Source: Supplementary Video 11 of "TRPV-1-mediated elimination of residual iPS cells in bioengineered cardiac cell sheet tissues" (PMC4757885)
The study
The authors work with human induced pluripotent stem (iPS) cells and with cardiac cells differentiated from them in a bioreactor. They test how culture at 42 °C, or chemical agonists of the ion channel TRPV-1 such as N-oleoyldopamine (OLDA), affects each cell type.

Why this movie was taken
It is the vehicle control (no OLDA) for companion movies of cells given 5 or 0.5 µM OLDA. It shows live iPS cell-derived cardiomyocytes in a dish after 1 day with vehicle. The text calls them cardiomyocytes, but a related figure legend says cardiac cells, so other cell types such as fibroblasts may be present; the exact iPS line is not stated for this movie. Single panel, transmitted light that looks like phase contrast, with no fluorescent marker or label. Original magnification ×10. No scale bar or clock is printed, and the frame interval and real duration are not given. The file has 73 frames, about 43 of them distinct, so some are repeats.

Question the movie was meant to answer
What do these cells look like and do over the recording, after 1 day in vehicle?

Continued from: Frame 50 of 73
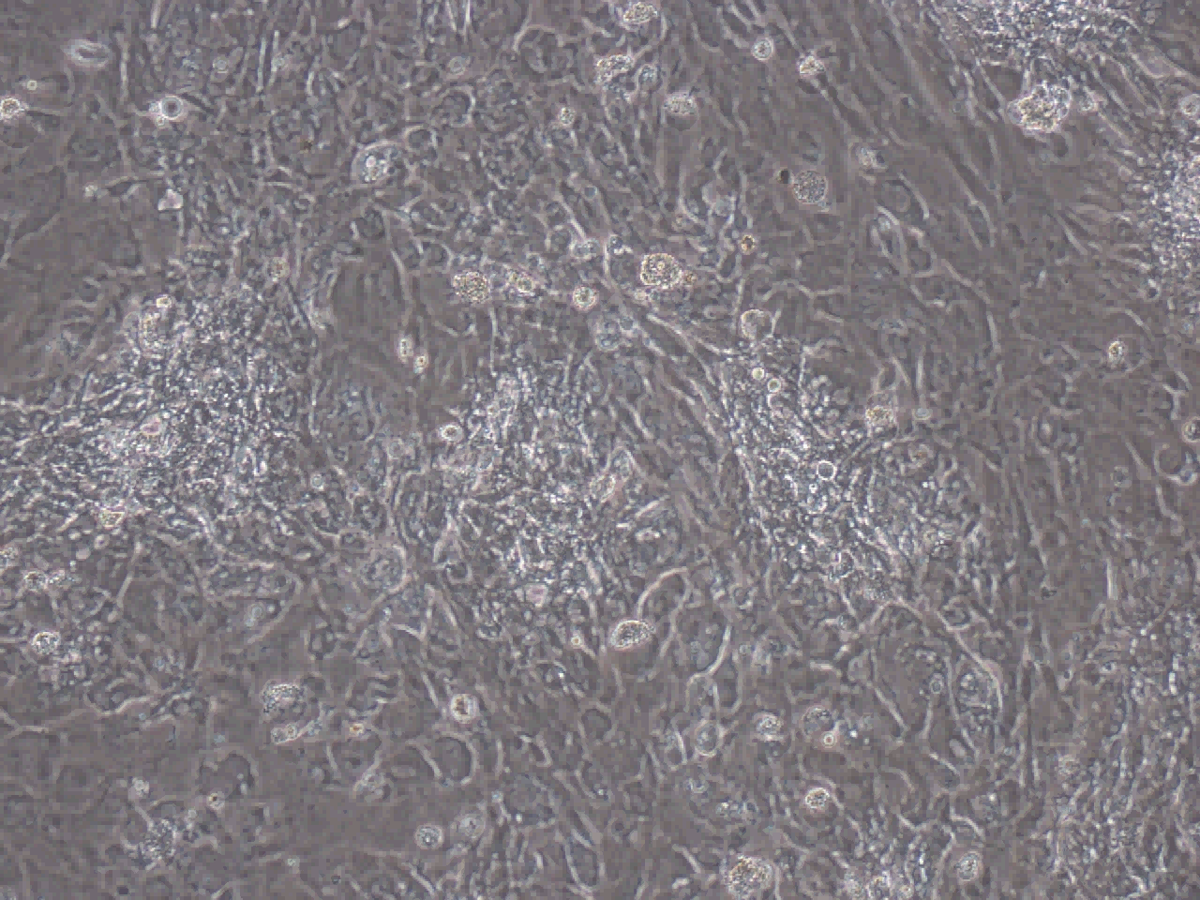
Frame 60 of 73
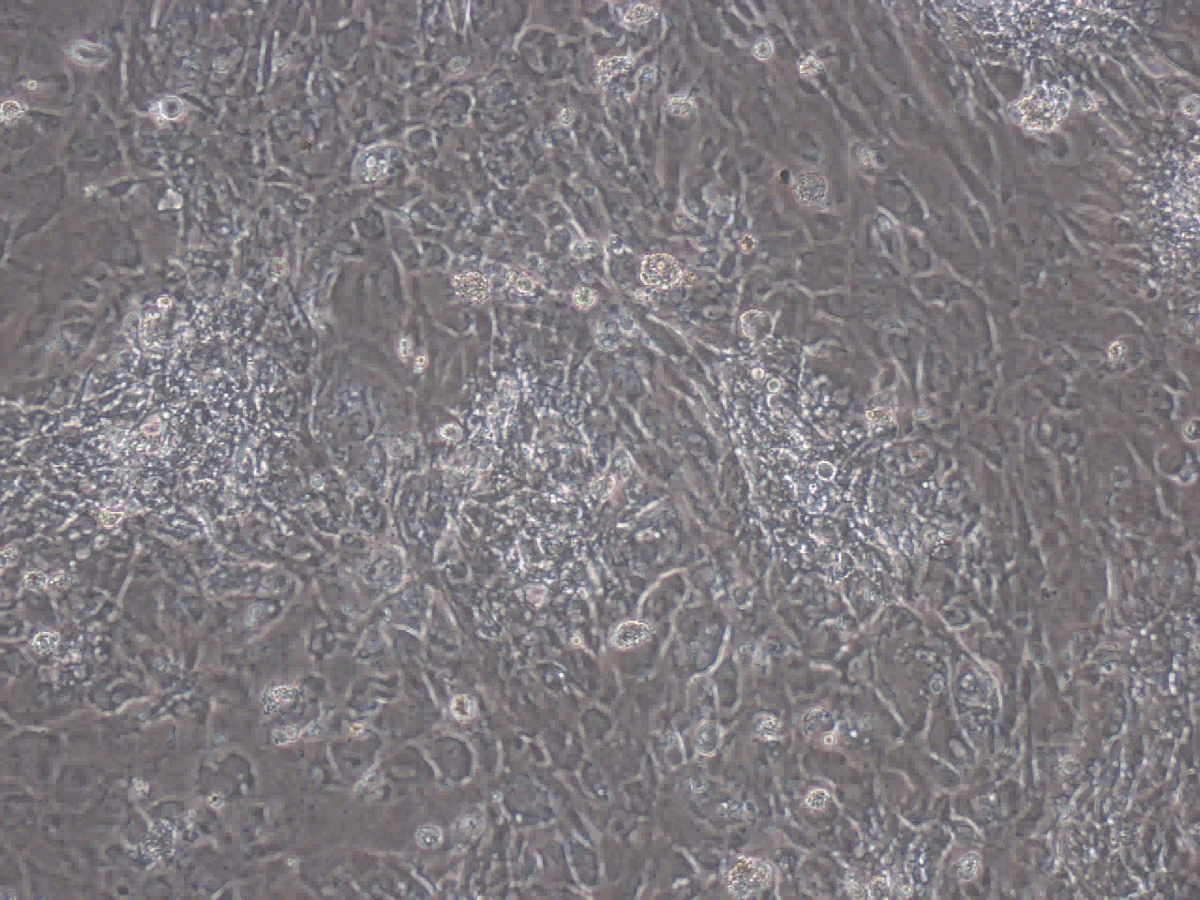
The cardiac sheet rests through this interval, relaxed between beats. On the right-hand central patch, the paired bodies and the ring-shaped body hold their spacing, and the bodies carried by the other patches stay in place too, so the recoil ending at frame 50 is complete. Another quiet stretch after a contraction and its recovery supports brief, paced beats rather than continuous twitching or a sustained contracture. If the 18 to 19 frame spacing holds, the next contraction would fall a few frames from now.

At the far left margin, the granular body creeps on in its usual direction at about its usual pace, and has now travelled about half its own width since the start, while the small round body beside it stays sharp and still. Movement that ignores both beats and pauses points to a loosely attached cell or clump carried by the medium, or moving on its own, rather than one pulled by the beating sheet.

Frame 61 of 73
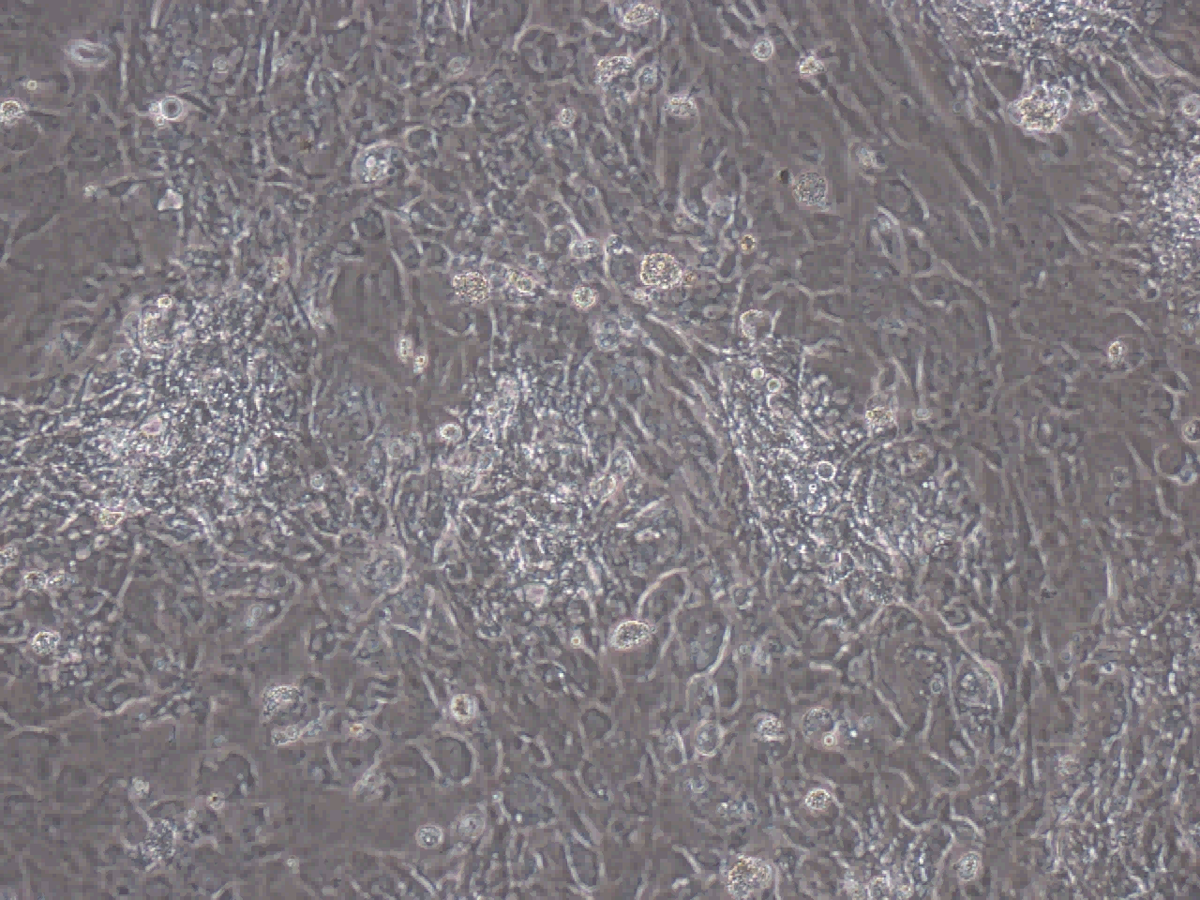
The cardiac sheet is still at rest, with no shortening or recoil in this step. The paired bodies and the ring-shaped body on the right-hand central patch keep their spacing, and the bodies at the far and lower edges of the other central patch stay in place. The patches are relaxed, in the pause before the next beat. That agrees with the earlier spacing of contractions, which would put the next one a few frames later, but does not yet test it.

The grain of the thick patches changes, but so does the texture of flat, stationary cells and of loose bodies, so image compression explains it better than force. The rounder look of the granular body at the far left margin belongs to the same change.

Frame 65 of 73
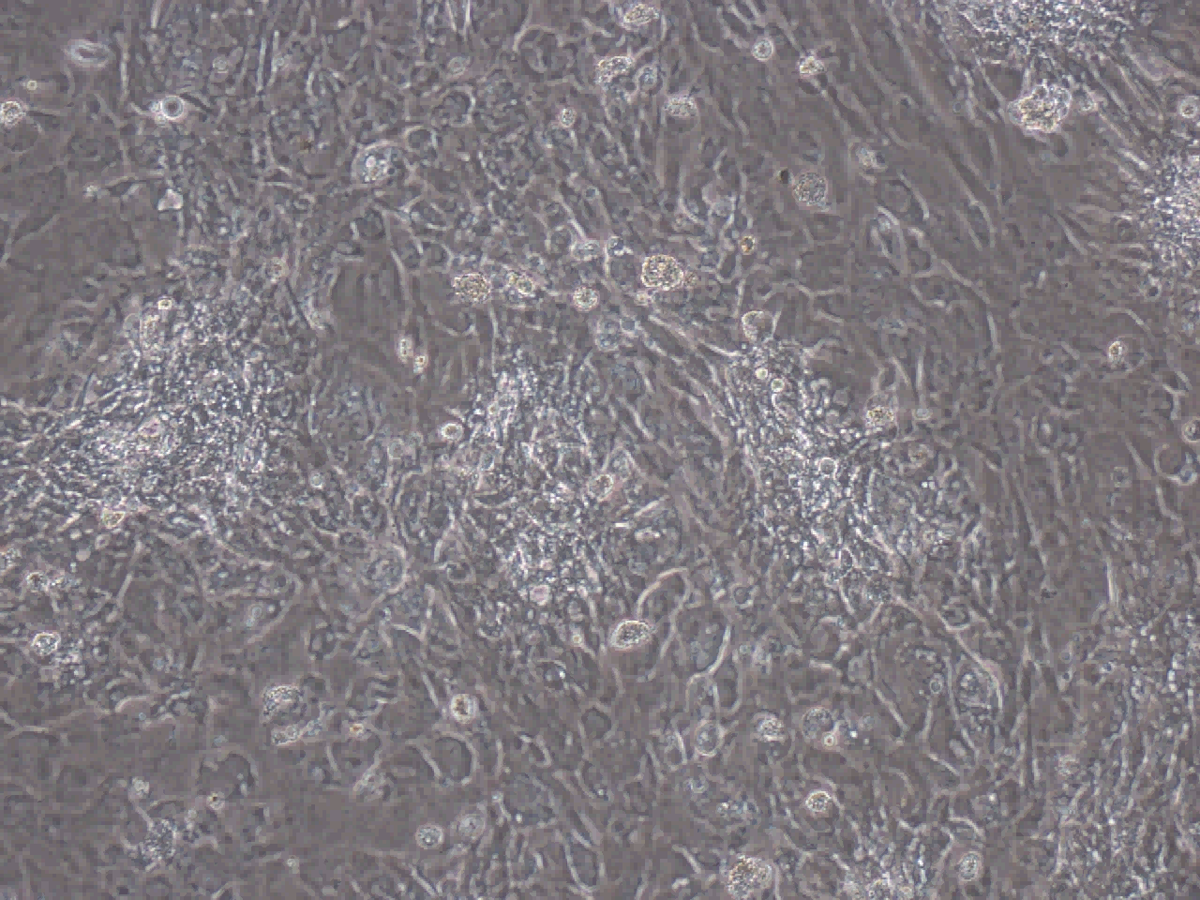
The cardiac sheet contracts again, with all the dense patches shortening in the last step. On the right-hand central patch, the paired bodies move away from the aligned tract and the ring-shaped body rises toward them and loses its crisp rim, as at frames 29 and 47. On the other central patch, the embedded body near the tract sharpens and moves inward, and the lower-edge body does too. The left patch and the patches at the upper right, right and lower margins shorten in the same step.

This meets the expectation set at frame 60: contraction appears 18 frames after the last, following earlier spacings of 19 and 18. Such regularity points to a stable pacemaker, probably spontaneously depolarising cardiomyocytes whose impulse spreads through gap junctions, although the shortening is too fast to show a route here and the unknown frame interval prevents a rate. The distances match the earlier beats, so neither rhythm nor strength visibly falls. The granular body at the far left margin only continues its slow creep.

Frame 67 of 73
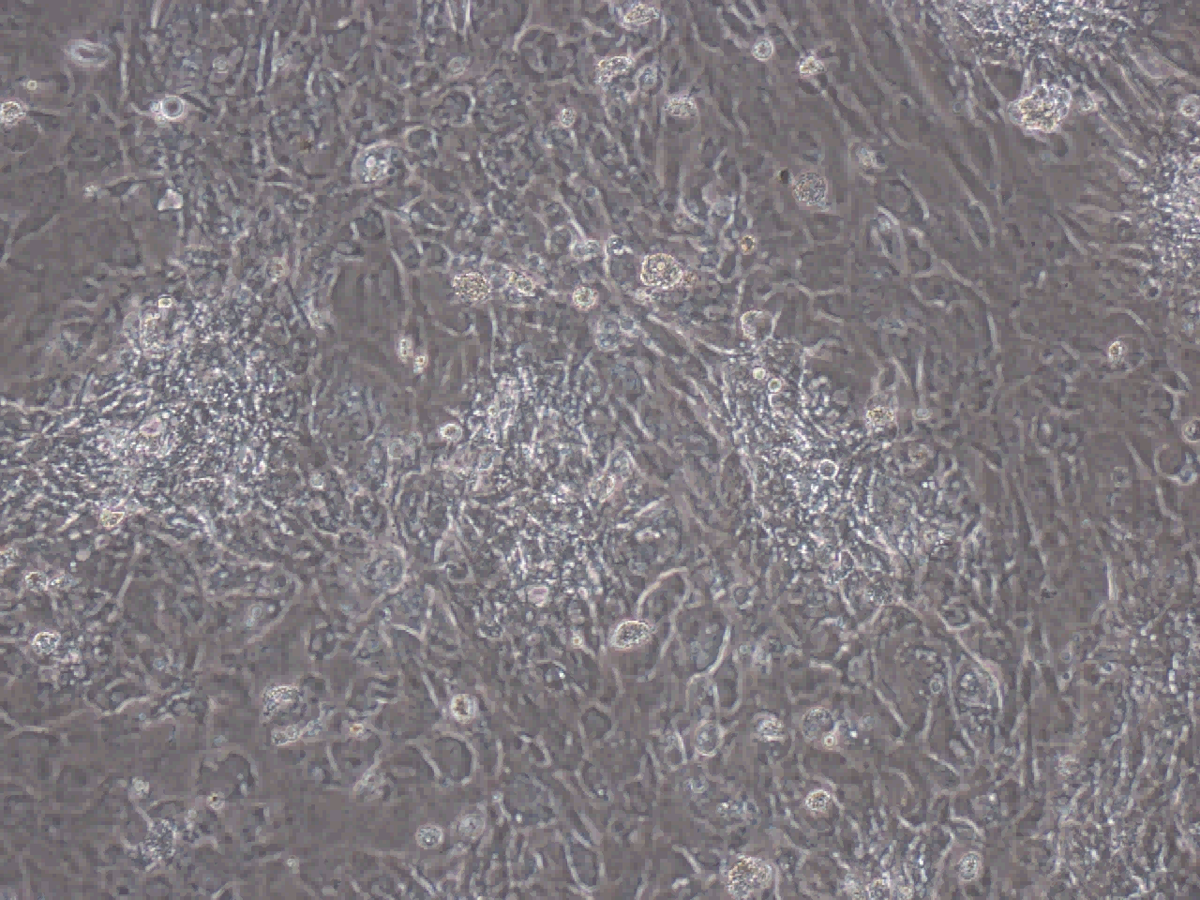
The cardiac sheet relaxes from the contraction at frame 65, a little in the first step and much more in the second. On the right-hand patch, the ring-shaped body regains its crisp rim and settles away from the paired bodies, which move back toward the aligned tract; it also begins its sideways return. On the other central patch, the embedded body near the tract moves back toward it and loses contrast, and the lower-edge body eases outward. The left and central patches keep about two fifths of their shortening, while the patches at the upper right and lower margins still hold more than half. Flat cells hold still, so this is not drift of the dish.

The order and directions match the recoveries after frames 29 and 47. This fourth return suggests that the sheet still restores its resting length after each beat, with no sign of tension building up. Calcium reuptake and elastic recoil probably drive it, although neither is measured.

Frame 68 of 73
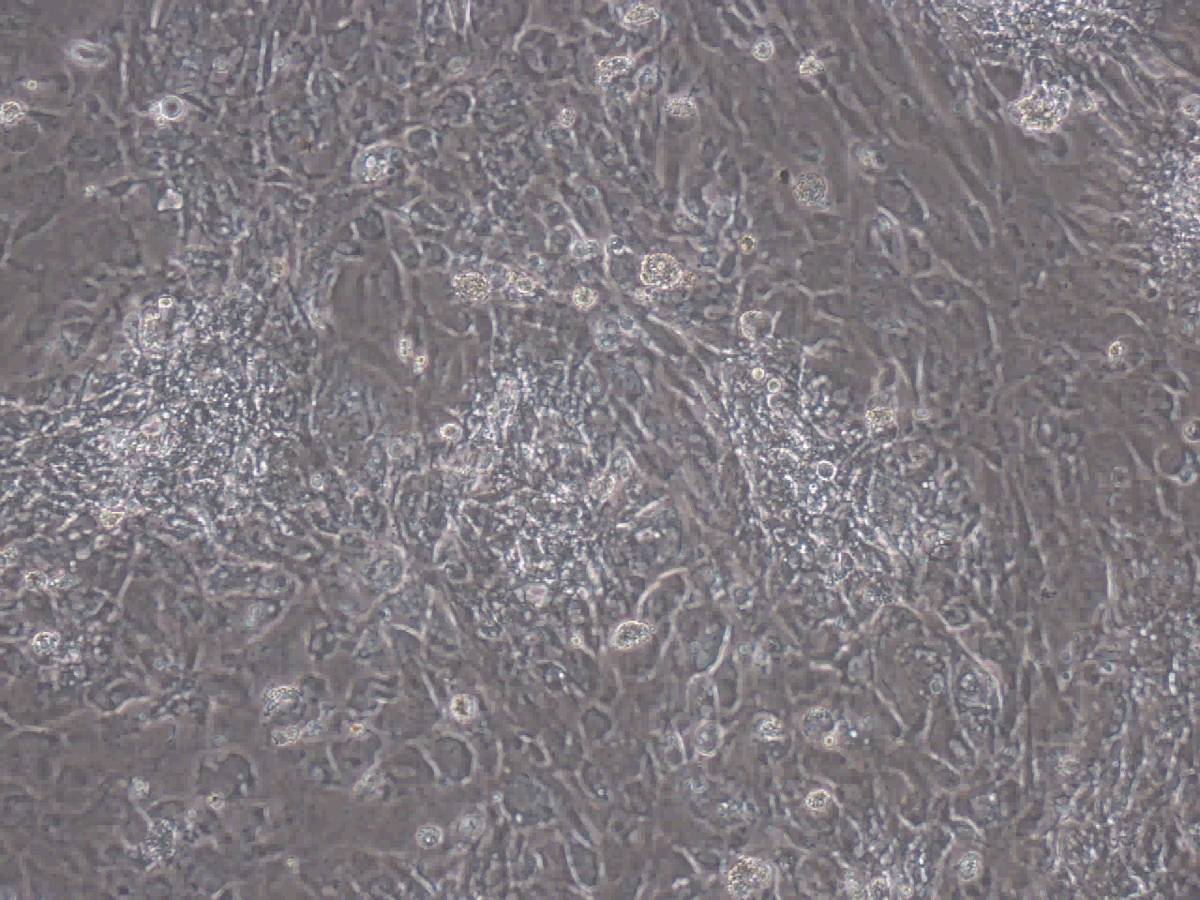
The cardiac sheet finishes its relaxation in this step, across all the dense patches. On the right-hand central patch, the ring-shaped body eases toward the aligned tract and away from the paired bodies, which complete their own smaller return. The bodies on the other central patch move back outward, and the patches at the upper right and lower margins give up most of the shortening they had kept.

The ring again recovers later than the bodies above it, as around frames 14, 32 and 50, so this lag has followed all four contractions. The lower-edge body on the other central patch and the outer patches lag too. A path that repeats this closely suggests stable attachments. The lower tissue may recoil late because it is stiffer or anchored differently, or because calcium is cleared more slowly there, or because the impulse reaches it later; nothing here reports calcium or voltage. After a day in vehicle, the sheet thus reproduces its recovery as well as its contraction.

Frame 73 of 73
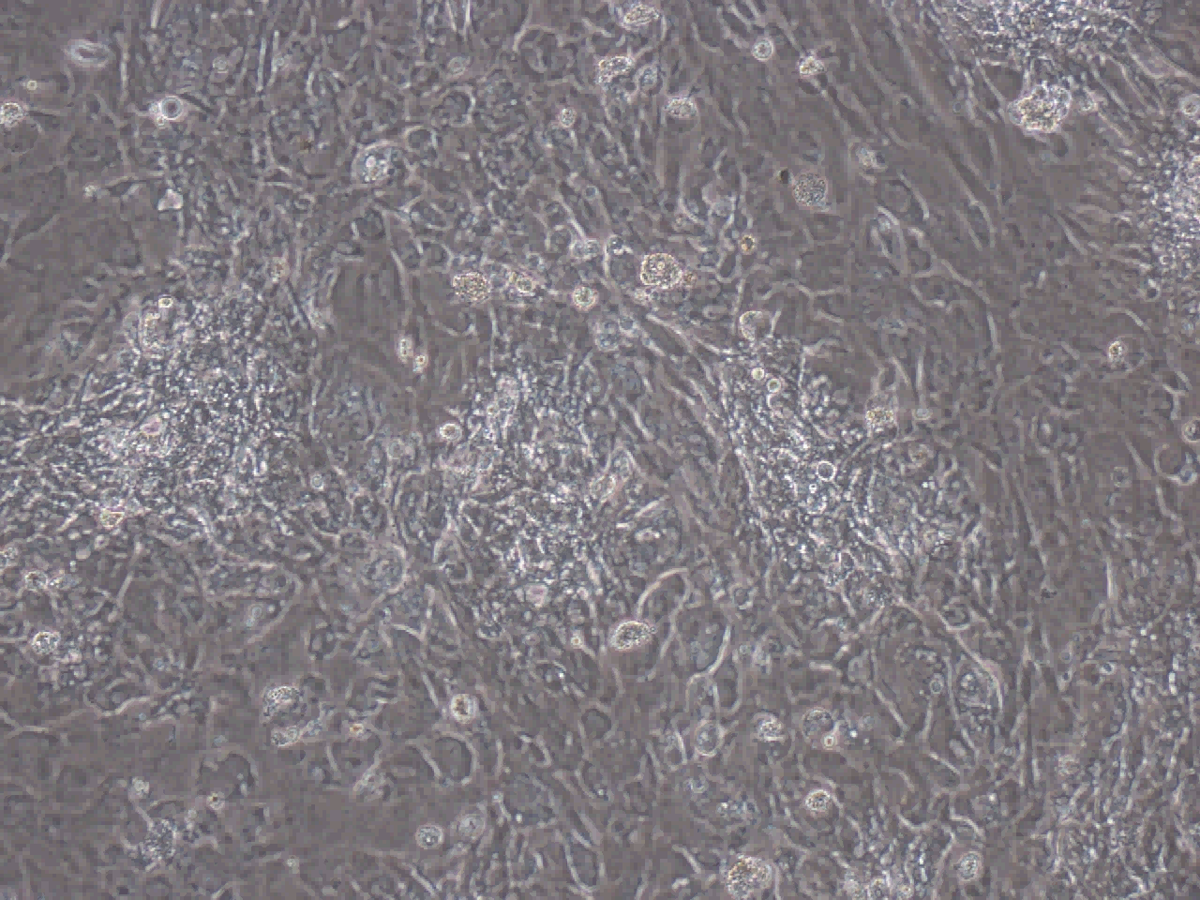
The cardiac sheet rests as the movie ends, relaxed between beats. The paired and ring-shaped bodies on the right-hand central patch hold their spacing, so the recoil at frame 68 has ended and no new shortening has begun. At the earlier spacing, the next contraction would fall about ten frames after the recording stops.

After one day in vehicle, the sheet stays attached. Its dense patches, from the left patch across both central ones to the right and lower margins, shorten together from frames 10, 29, 47 and 65, by nearly the same distance each time, and recover by a similar path with the outer and lower tissue last. That is most simply explained by paced, calcium-driven contraction in coupled cardiomyocytes, with flatter cells holding the layer in place. It is the baseline for OLDA, but pacemaker location, calcium, TRPV-1 activity and true beat rate remain unmeasured.

The granular body at the far left margin has crept one way by about two thirds of its own width over the recording while its neighbours stayed still. The steady pace through beats and pauses makes it loose material, not beating tissue.

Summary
Human iPS cell-derived cardiac cells form an attached, aligned, nearly confluent sheet whose dense patches beat spontaneously in vehicle. All the dense patches take part: the left patch, the two central ones, and those at the upper right, right and lower margins, together about a third of the field. They shorten together from frames 10 (fullest at 11), 29, 47 and 65, over one or two frames, and lengthen over the next three or so (complete by about 14, 32, 50 and 68). Each beat repeats the same directions and nearly the same distances. The 18 to 19 frame spacing suggests a steady pacemaker. In cardiomyocytes generally, an action potential admits calcium, sarcomeres shorten, gap junctions recruit neighbours, and calcium removal permits recoil; here that chain is inferred from movement.

Loose rounded bodies creep slowly over the sheet throughout, including the large one below the central patches. The granular body at the far left margin travels steadily one way, by about two thirds of its width, at the same pace in beats and pauses. The pauses are therefore real and the frames fairly evenly spaced, so the rhythm is probably regular in time as well as in frame number.

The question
The movie answers the question well for appearance and beating. After one day in vehicle, the cells remain spread, and the sheet shows no visible detachment or wave of rounding (compare frames 1 and 73). The dense patches contract and recover four times: frames 9 to 14 show a whole beat, and 28 to 32, 46 to 50 and 64 to 68 repeat it. Flat cells that stay fixed rule out whole-dish drift. The movie cannot give a beat rate in real time, identify cell types, measure viability or report calcium or TRPV-1 activity. One field also cannot show whether OLDA changes anything. In the companion fields the tissue also beats, about every 5 frames in 5 µM OLDA and every 3 frames in 0.5 µM, while the 37 °C day 1 control repeats about every 18 frames as here. The frame intervals are unknown and each condition has one field, so this cannot be read as a drug effect on rate.

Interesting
The outer patches run slightly late. In the first beat, the left and central patches made about three quarters of their shortening in the first step and the right and lower margins only about half; the outer ones also relaxed later in every beat, as did the ring-shaped body low in the right-hand central patch. An impulse spreading from the left and central region would explain this, but so would slower contraction and calcium removal at the edges. In another human iPS cardiomyocyte sheet, contraction began at several sites whatever the electrical order, and relaxation spread from the centre (PMC7511828). I am fairly sure of the lag, unsure of its cause. Fast voltage and calcium imaging would separate these.

The patches beat together although the cells between them hardly move. Fibroblasts can carry an impulse between cultured cardiomyocytes, though more slowly (PMC3123623), so flat cells here may conduct without shortening. A mechanical pull or a path through unseen muscle is also possible. A gap-junction blocker, and troponin, vimentin and connexin-43 staining, would help.

Loose bodies do not all drift alike. Most creep the same way at different speeds, while a rounded body at the far edge of the left-hand central patch creeps the opposite way and others, including the paired and ring-shaped bodies, show no net travel. Medium flow over weakly attached dead cells could explain the majority, but not the one that opposes it, which may be tethered or moving itself. I am sure of the movement, less of its cause. A viability dye, tracer beads and a gentle wash would test this.

